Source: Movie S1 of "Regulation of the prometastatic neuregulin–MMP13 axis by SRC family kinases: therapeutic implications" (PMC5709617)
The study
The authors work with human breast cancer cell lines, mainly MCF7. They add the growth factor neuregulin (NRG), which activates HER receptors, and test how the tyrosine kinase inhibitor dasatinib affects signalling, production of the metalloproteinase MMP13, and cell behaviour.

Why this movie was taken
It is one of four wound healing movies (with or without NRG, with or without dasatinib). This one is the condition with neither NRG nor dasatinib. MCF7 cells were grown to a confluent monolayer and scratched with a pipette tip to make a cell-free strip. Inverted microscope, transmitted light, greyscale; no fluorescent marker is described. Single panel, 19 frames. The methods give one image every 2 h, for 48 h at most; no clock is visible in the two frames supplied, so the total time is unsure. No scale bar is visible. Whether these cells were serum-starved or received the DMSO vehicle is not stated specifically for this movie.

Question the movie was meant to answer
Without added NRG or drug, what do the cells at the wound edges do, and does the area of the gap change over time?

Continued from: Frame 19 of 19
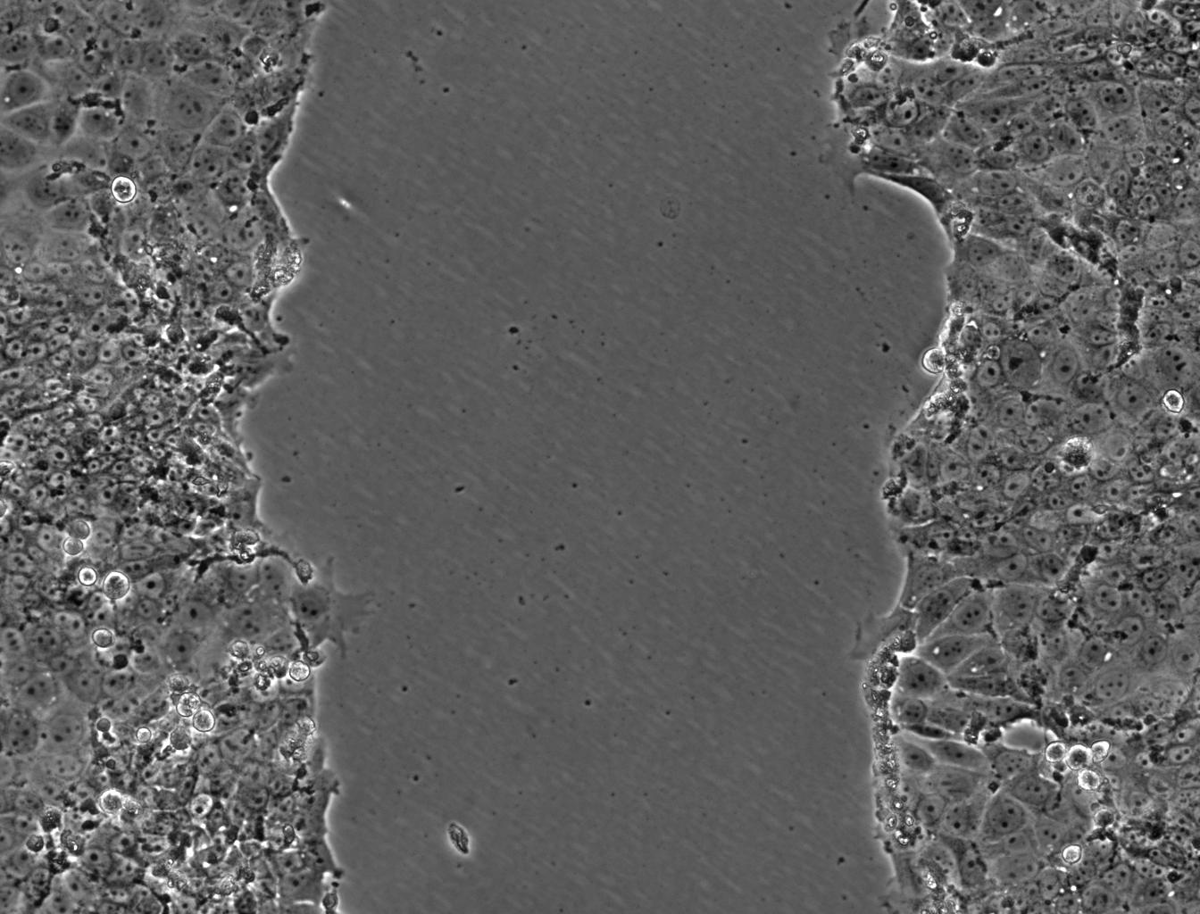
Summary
MCF7 border cells pull with lamellae on the substrate while junctions, presumably E-cadherin based, keep followers attached, so each wound edge moves as a sheet. After wounding, the gap held only debris and one inert fragment. By frame 3 (about 4 h at 2 h spacing) both sheets were advancing, and by frame 5 (8 h) border cells showed flat lamellae. At least one early division is likely, because a cleaved pair at the left border in frame 2 had flattened by frame 3. Between frames 5 and 8 (8–14 h) the fronts filled notches, and a hole opened behind the lower right front. Later movement was patchier: the high right point advanced while the border below it lagged as a bay, and the upper left bulge stalled until about frame 13 before surging. Closure slowed from about 3.3% of the original gap per interval to about 1.6% by frame 8, and stayed between roughly 1 and 2% afterwards. The stretched front rows and cohesive followers favour pulling from the edge. Crowding and division may contribute, but neither was measured.

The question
Yes, the gap area changes: both edges advance, the right somewhat more, and the gap loses about a third of its area between frames 1 and 19 but stays widely open. Debris in the gap shifts by only about 2% of the combined advance, so stage drift does not explain this. Frames 1, 5, 11, 13 and 19 show this progression. The border cells extend lamellae and spikes, sometimes retract or round up, and stay attached to their sheets. The movie answers the descriptive question clearly. It answers the cause only partly, because migration is not separated from proliferation and the serum state is unknown. The companion movies put it in scale, with one field each: with NRG the gap is almost closed by frame 11, whereas with dasatinib alone its area stays within about 1%. The basal advance therefore probably needs a dasatinib-sensitive kinase.

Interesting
First, a hole opens behind the lower right front by frame 8 and later shrinks but persists to frame 19, with round cells beside it. Pulling may have torn weak junctions, or dying cells may have left space. Similar smooth-edged holes open in the fast-moving NRG sheets, which fits pulling but does not prove it. The hole is certain, its cause is not. E-cadherin imaging, traction microscopy and a caspase reporter would separate these.

Second, the smooth bay on the right front deepens and stays open to frame 19 while its upper point extends. In other epithelia recessed edges usually advance faster than protruding ones (PMC4510701), so this is the opposite of what is expected. Poor local adhesion, damaged matrix or weak cable contraction could explain it. I am confident it persists, but not why. Myosin and paxillin imaging, matrix staining and laser cuts along the arc would test this.

Third, bright round cells are more conspicuous in frames 11–19 than in frame 5, especially in the lower left sheet. This could reflect mitosis, death or exhausted medium. It is unlikely to explain the slowing: most of the slowing came before frame 8, and round cells also persist in the NRG sheets, which close. A histone reporter with a death dye, frequent imaging and medium replacement would test what they are.

